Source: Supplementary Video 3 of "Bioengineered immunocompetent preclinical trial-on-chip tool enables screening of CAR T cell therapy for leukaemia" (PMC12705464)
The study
The authors build a microfluidic chip modelling human leukaemia bone marrow, with human vascular, stromal and bone marrow immune cells and B-ALL leukaemia cells in a 3D fibrin gel, and use it to follow anti-CD19 CAR T cells after they are infused through the central sinus.

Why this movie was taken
It is part of the live imaging of individual CAR T cells in the chip. Single-panel 2D time-lapse fluorescence. Red: CAR T cells (second-generation anti-CD19 4-1BBζ, by default; labelled with DiD dye). Green: Reh B-ALL leukaemia cells expressing GFP. Blue: vessel-forming HUVECs (RFP, shown in blue), according to the related figure legend; this movie's own caption names only red and green. Imaging was in the medullary cavity region, 2–4 days after infusion, on an inverted microscope with a 20× objective. The methods give one frame every 5 min for 12 h, and also every 30 s for 4 h for migration tracking; which applies here is not stated. No clock or scale bar is visible in the two frames seen.

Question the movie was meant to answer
How does a CAR T cell behave around leukaemia cells in the chip, and does either cell type change over time?

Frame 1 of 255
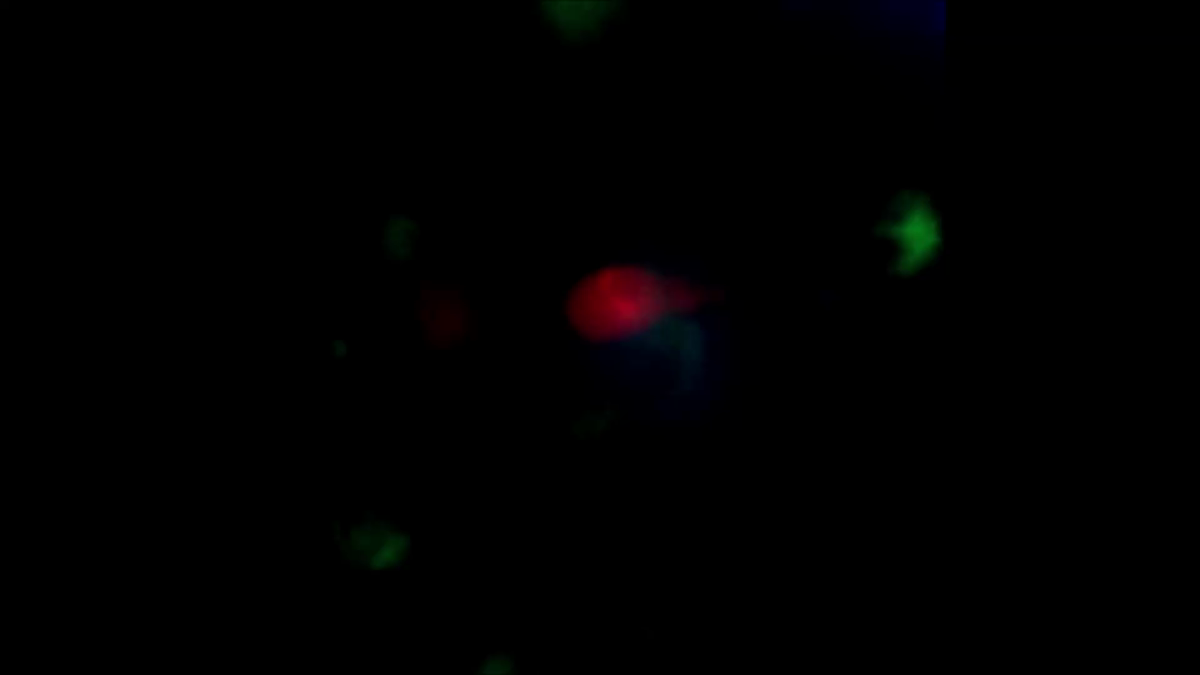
The system is a hunter and its targets in an engineered leukaemic marrow: anti-CD19 CAR T cells, labelled with DiD, move through fibrin among GFP-expressing Reh B-ALL cells, with HUVEC vessels nearby. T cells typically crawl through such gels by actin-driven protrusion at the front and myosin contraction at the rear. When the CAR binds CD19, its ζ and 4-1BB domains signal, the cell normally stops and forms a synapse, and it delivers perforin and granzymes that trigger target death. A target whose membrane fails leaks its GFP. The movie asks whether this T cell searches, engages or kills, and whether either partner changes.

At the start, one CAR T cell is polarised, with a broad rounded body and a narrow, dimmer extension that is probably a trailing uropod, though direction needs later frames. It adjoins a weak, curved GFP signal overlapping a faint, rounded patch in the HUVEC channel. That patch is about cell-sized, so it is more likely a single endothelial cell or debris than an open vessel. The weak GFP could be a leukaemia cell already losing GFP, one expressing little or lying out of focus, or debris; a 2D view cannot prove contact. The brighter GFP-positive bodies lie apart from this T cell; those wholly in view are irregular and no larger than it, so they may be damaged leukaemia cells or fragments. A second, fainter DiD-labelled cell sits nearby, probably deeper. No round, intact target is in view and no killing can yet be claimed.

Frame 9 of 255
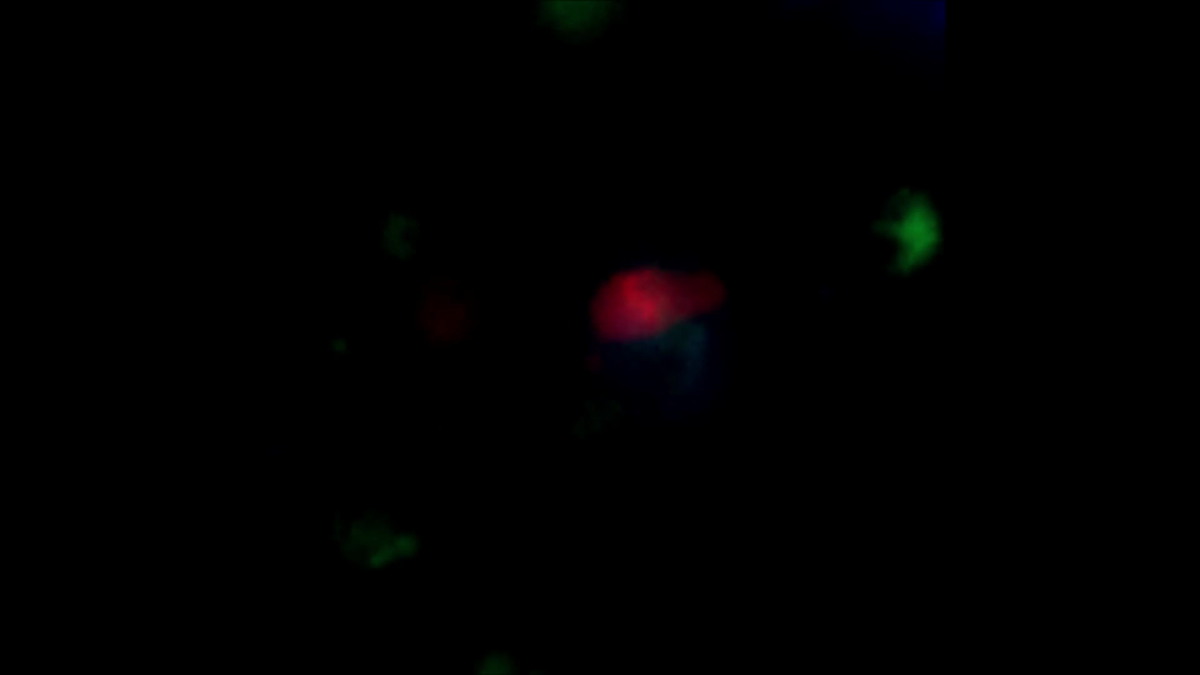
The CAR T cell is shifting its contents from its broad body into the narrow extension while staying beside the weakly GFP-positive structure. The body's far margin has drawn in, and the thin, tapering process has become a thick, blunt lobe whose tip hardly advanced. This weakens my earlier uropod reading: the extension now looks more like a protrusion being filled. Actin growth at that end and myosin contraction at the other would probably drive this, though a uropod rounding up as the cell shortens remains possible.

A small, dim DiD spot has appeared below the retracting margin. It may be a membrane fragment left behind, or a thin process joined to the cell out of focus.

The neighbouring weak GFP signal persists without clear loss, so killing remains unsupported. A small GFP-positive spot now protrudes from the side of a distant, irregular GFP-positive body that no T cell touches. The rest of that body keeps its outline, so this may be a loose particle shifting beside leukaemic debris rather than a living cell changing shape. All this happened in one step at frame 6; each image is held for about five frames, so frame 9 adds no new time point.

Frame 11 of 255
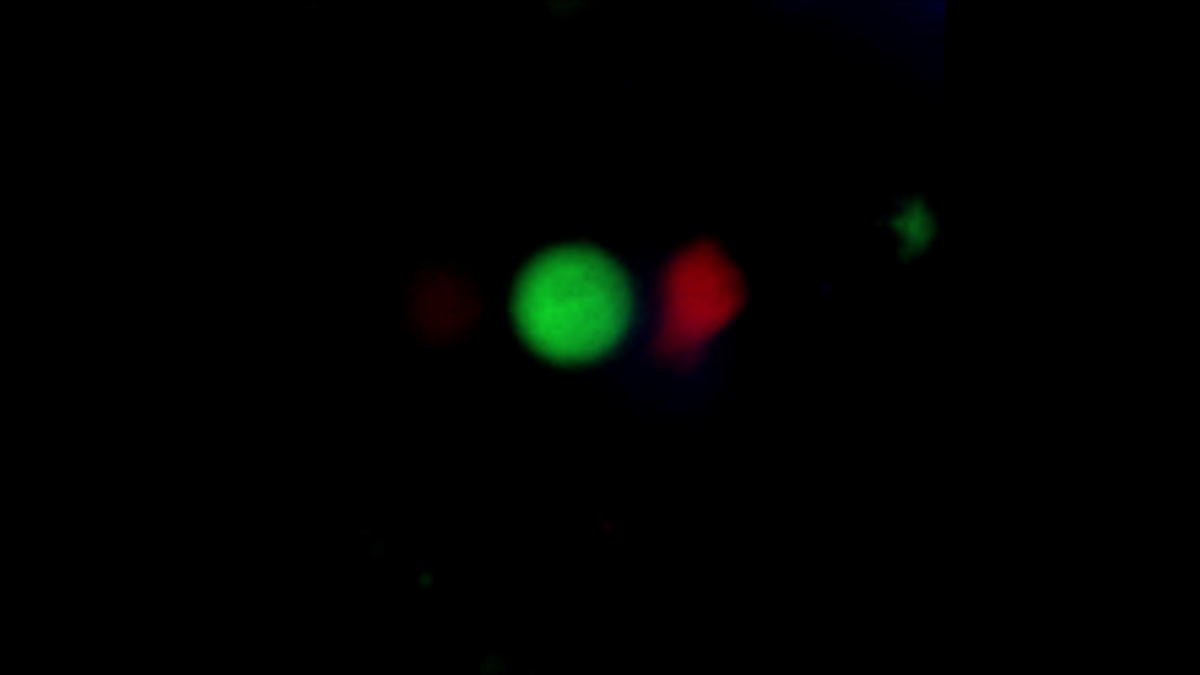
An intact leukaemia cell is now seen between the two CAR T cells, but this looks like a break in the recording rather than an arrival. In a single step the round cell appears, the main CAR T cell lies about half a leukaemia-cell width from where it was and has a new shape, and the small GFP-positive bodies fade by half or more while the dim DiD-labelled cell brightens. One cell moving in would not do all of that; a jump in time, together with a change of focus, would. GFP synthesis is far too slow to explain it, and fast drift from another depth is possible but less likely.

The leukaemia cell's smooth round outline and strong, even GFP suggest a sealed membrane and no polarity. The CAR T cell is polarised, with a dimmer tail beside the HUVEC-channel patch, and a gap of about a third of the leukaemia cell's width separates them, so no synapse is evident. Its movement across this step cannot be read as crawling.

The weak GFP structure beside the T cell is no longer seen, but it faded together with the other GFP bodies, so its loss is not evidence of killing.

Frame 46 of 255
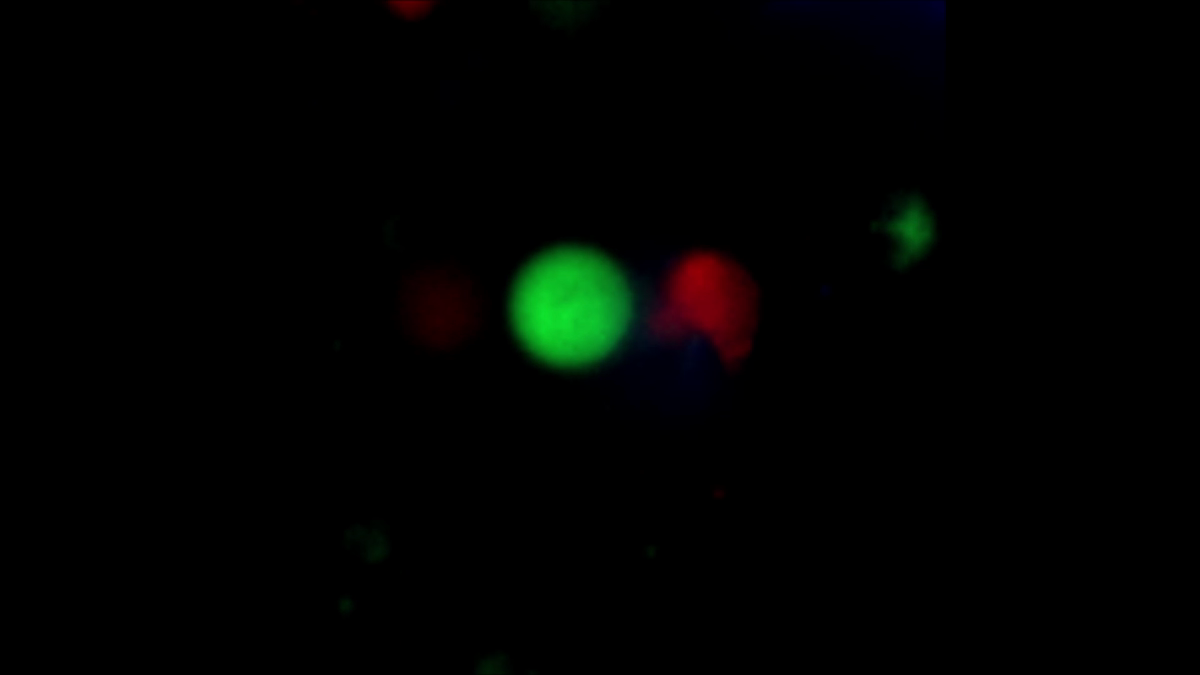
The CAR T cell is probing its surroundings without leaving the spot. It elongates alongside the leukaemia cell, draws up into a compact body, then sends a lobe away from that cell, which thins into a long, tapering process by frame 36. By frame 46 that process is gone, and the cell has spread a dim extension toward the leukaemia cell and a second lobe down the other side of the faint HUVEC-channel structure. Actin probably drives each protrusion and myosin its withdrawal, while adhesion to that structure, fibrin confinement or weak target contact could hold the body in place. The protrusions point in changing directions and the body does not follow them far, so this is not sustained migration.

The leukaemia cell stays round and keeps its GFP, so its membrane has not failed. The new extension narrows the gap, but contact is unproven and no stable synapse has formed. The dimmer DiD-labelled cell remains round and still, and another enters at the field's edge.

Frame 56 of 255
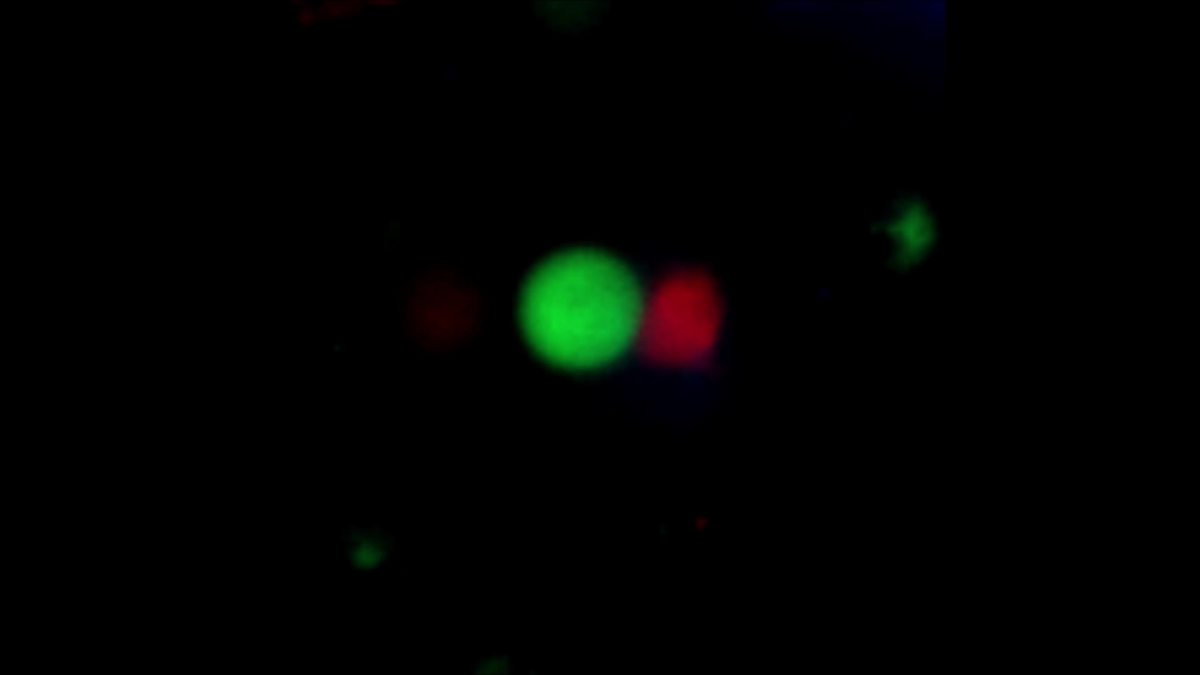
The CAR T cell has reached the leukaemia cell: its dim extension became the leading edge, and the rest of the body followed. By frame 51 the lobe beside the HUVEC-channel structure has been drawn in and the elongated cell's front overlaps the target's margin. By frame 56 it has shortened into a compact body with a broad side along the target and a small process on the far side, probably a retracting rear. Actin spreading at the contact with myosin shortening behind would do this, and the shape suits an early synapse in which CAR binds CD19, though a 2D view cannot show binding or CAR signalling.

The leukaemia cell stays round with even GFP, so there is no sign of membrane failure. It shifts toward the T cell by just under a tenth of its own width, mostly after the two meet. Neither the dim DiD-labelled cell nor the distant GFP-positive body moves clearly with it, so the T cell probably pulls the target through an adhesive contact; local gel movement is less likely.

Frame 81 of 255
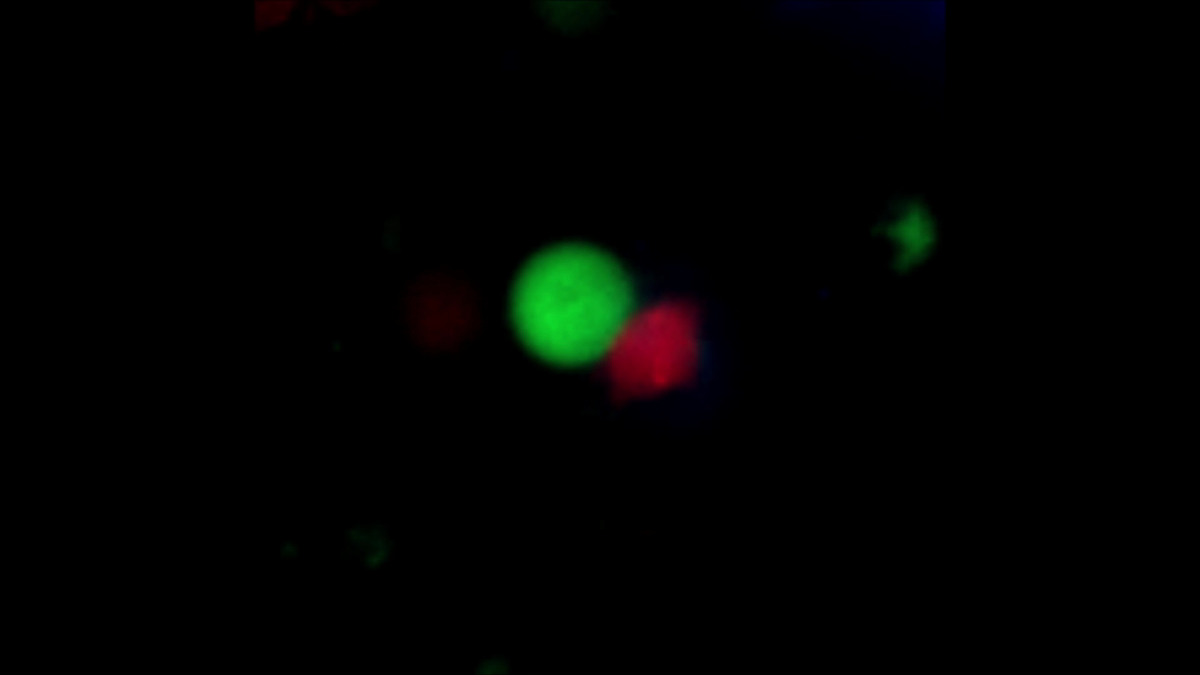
The CAR T cell is renegotiating its hold on the leukaemia cell. Its body first backs away, leaving only a dim extension toward the target through frames 61–70. By frame 73 the body has returned with a broad side against the target, then it spreads and slides around the target's flank by frame 81. This suggests a mobile contact, a kinapse, rather than a fixed synapse. Renewed CAR–CD19 binding could drive the spreading through actin, but ordinary crawling along a surface could look the same.

A bright DiD spot on the T cell's side away from the target is probably folded membrane or endocytic vesicles; DiD cannot identify lytic granules.

The leukaemia cell stays round and keeps its GFP, so no lysis is visible. It moves back when the T cell withdraws, edges toward the T cell again when the body returns, and is back near its pre-contact position once the T cell has slid round its flank. That pattern fits a target tugged by its contact and recoiling when released, with a push in the last step also possible. Far away, a small GFP-positive spot keeps changing place beside a dim, unchanging body. Both are much smaller than the intact target, so they may be leukaemic debris.

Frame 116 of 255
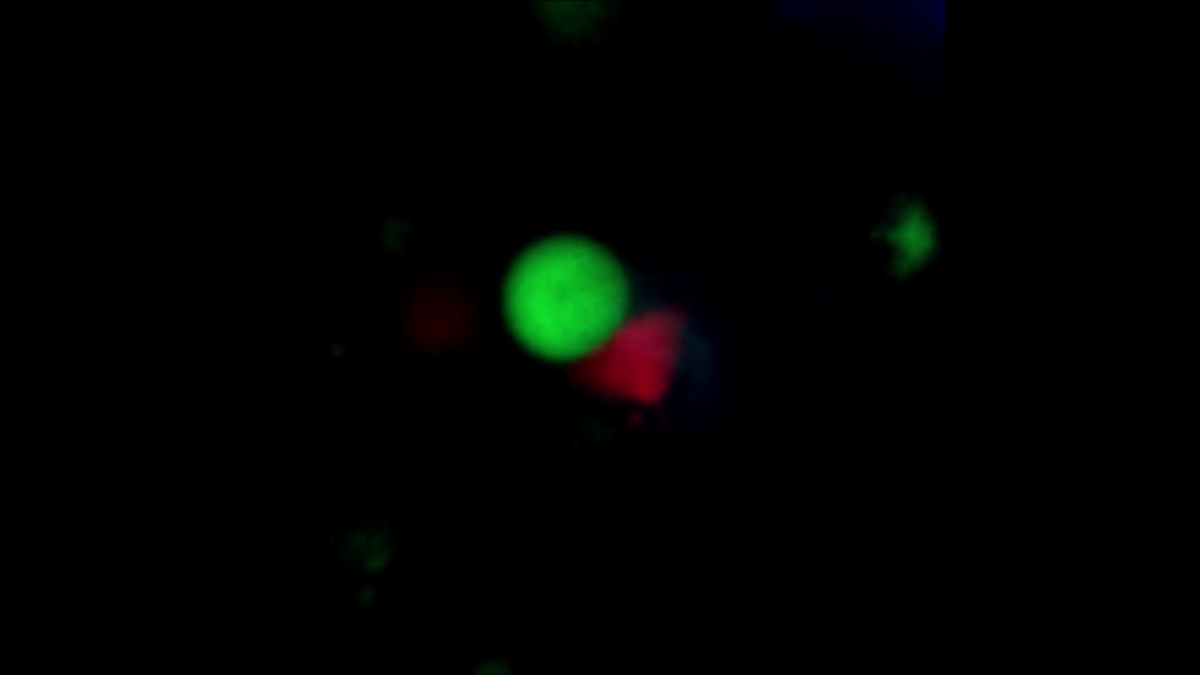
The CAR T cell keeps remodelling its contact with the same leukaemia cell, which fits the kinapse reading better than a fixed synapse. At frame 87 it sends a lobe along the target's underside, then withdraws it, so that by frame 93 only a blunt corner meets the target. By frame 99 it has extended away from the target, and its bright DiD spot now lies in the other half of the cell, so its polarity was probably not locked on the target. It shortens again and by frame 116 spreads a broad face against the target, probably by renewed actin growth.

The leukaemia cell shifts away in that last step while the dim DiD-labelled cell and the distant leukaemia cell do not, so a local push is likelier than gel movement. It stays round with steady GFP, so its membrane holds and no killing is visible.

A tiny DiD spot, probably a membrane fragment, appears to approach the T cell, by drift or perhaps on an unseen tether.

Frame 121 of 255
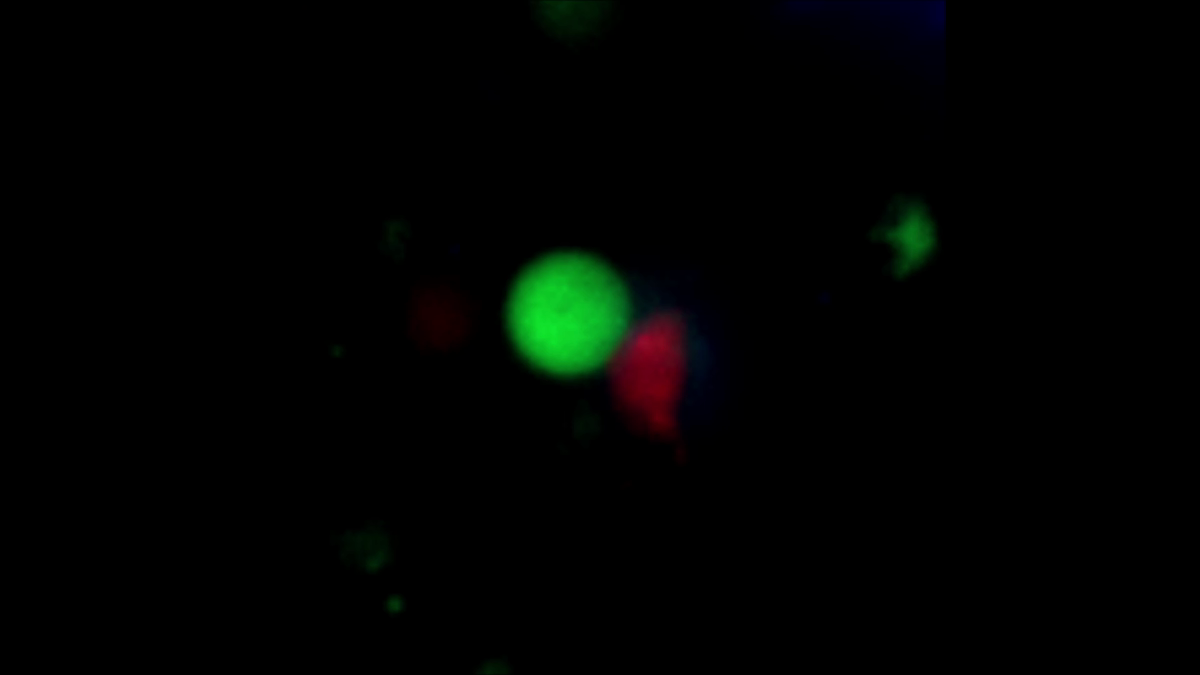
The CAR T cell is loosening its hold on the leukaemia cell again. It has withdrawn the lobe spread beneath the target and lengthened along the faint HUVEC-channel structure, tapering away from the target, so only part of its near side still adjoins it. Myosin contraction probably drew in the lobe while the other end extended or trailed.

The leukaemia cell has moved back into the space the lobe left, while the dim DiD-labelled cell and distant leukaemia cell barely move. This supports a local push at frame 116: when the lobe withdrew, the strained fibrin may have recoiled, or the T cell may have pulled the target along. The target remains round with steady GFP, so its membrane still holds.

A brighter DiD patch now lies near the contact, perhaps folded membrane or vesicles; it does not show granule delivery. A faint DiD spot lies just beyond the tapered end, making a thin membrane tether plausible, but it may not be the earlier fragment.

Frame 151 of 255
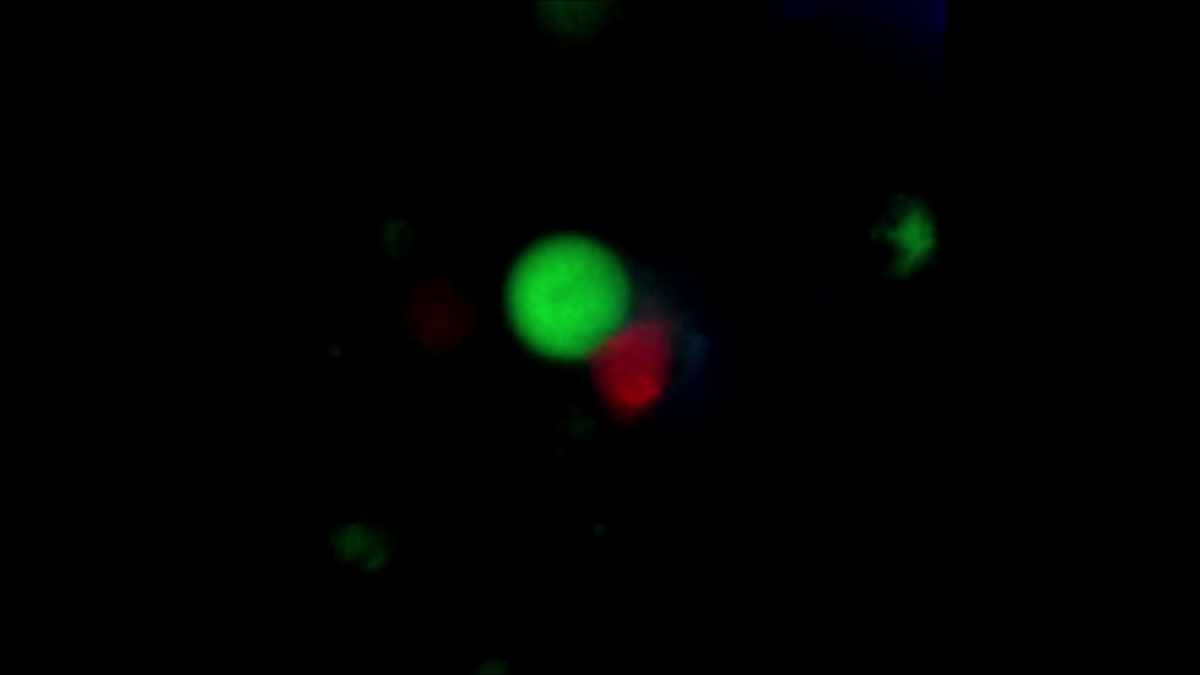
The CAR T cell reels in a trailing tail and rebuilds a broad face against the leukaemia cell. Its tapered end first splits into thin processes, then by frame 136 becomes a narrow neck carrying a DiD-bright knob. This supports the tether suggested at frame 121 and makes that end a probable uropod, so "loosening" there may have been mainly a rear slow to retract. By frame 141 the knob is gone and the body has shortened and widened along the target, probably by rear myosin contraction with actin spreading at the contact. A bright DiD patch now lies on the far side, perhaps the resorbed tail membrane, though the knob could instead have detached.

The broad face persists through frame 151, when a dim extension also reaches along the target's flank. That steadier contact is compatible with a synapse, but is still no proof of one. The leukaemia cell stays in place while the tail is out. Its displacement begins only in the step when the knob goes and the front broadens, and continues to frame 151, reaching nearly a fifth of its width. The dim DiD-labelled cell stays put, so a local push by the advancing T cell is likely. The target remains round with steady GFP, so no lysis is visible.

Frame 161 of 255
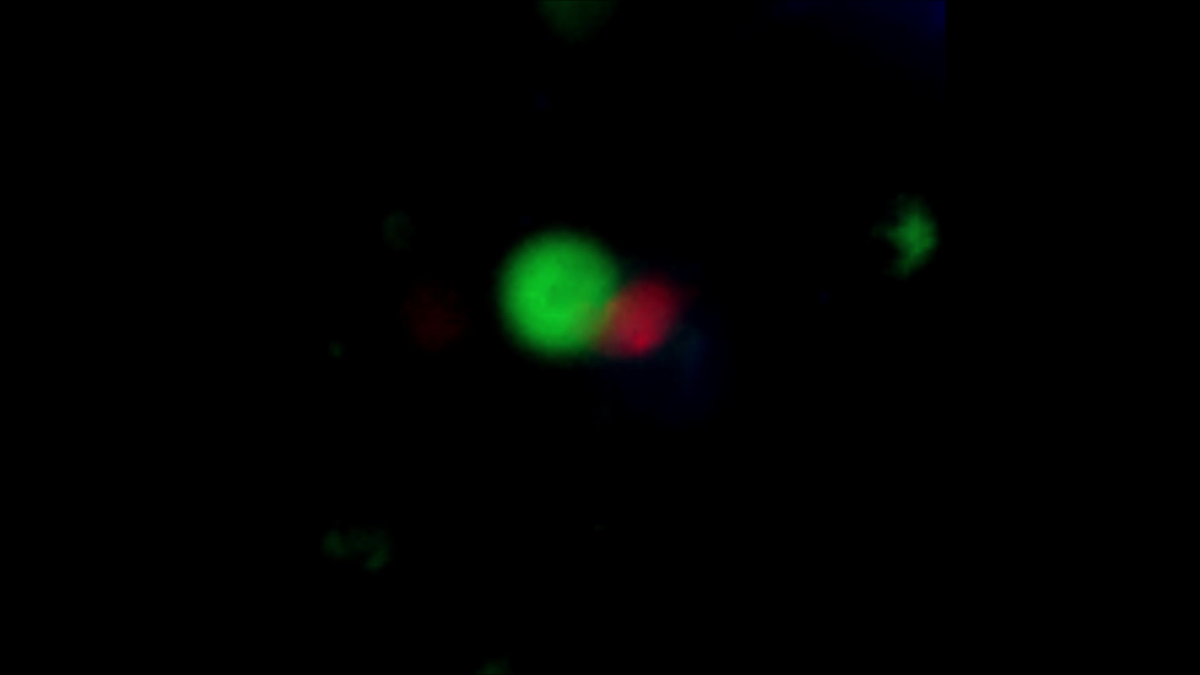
The CAR T cell crawls around the leukaemia cell's flank without letting go, turning the dim extension of the last note into its new leading edge. By frame 156 cell contents have filled that extension and the opposite end has rounded up, with the bright DiD patch still toward this rear; by frame 161 the whole body has followed. Actin at the front and myosin behind probably drive this. The steadier contact noted at frame 151 was therefore still mobile, closer to a kinapse than a fixed synapse.

A dim DiD lobe now overlaps the target's margin more deeply than before. The T cell may be sliding over or under the target, or pressing into it; a 2D view cannot tell these apart.

The leukaemia cell is nudged further away, and now the dim DiD-labelled cell on its far side shifts the same way while the distant GFP-positive body does not, so the push may be carried through the target and the fibrin between them. The target stays round. Its GFP is a little dimmer and its edge softer, but the dim DiD-labelled cell and other weak GFP bodies fade too, so a focus change is likelier than leakage. Lysis remains unsupported.

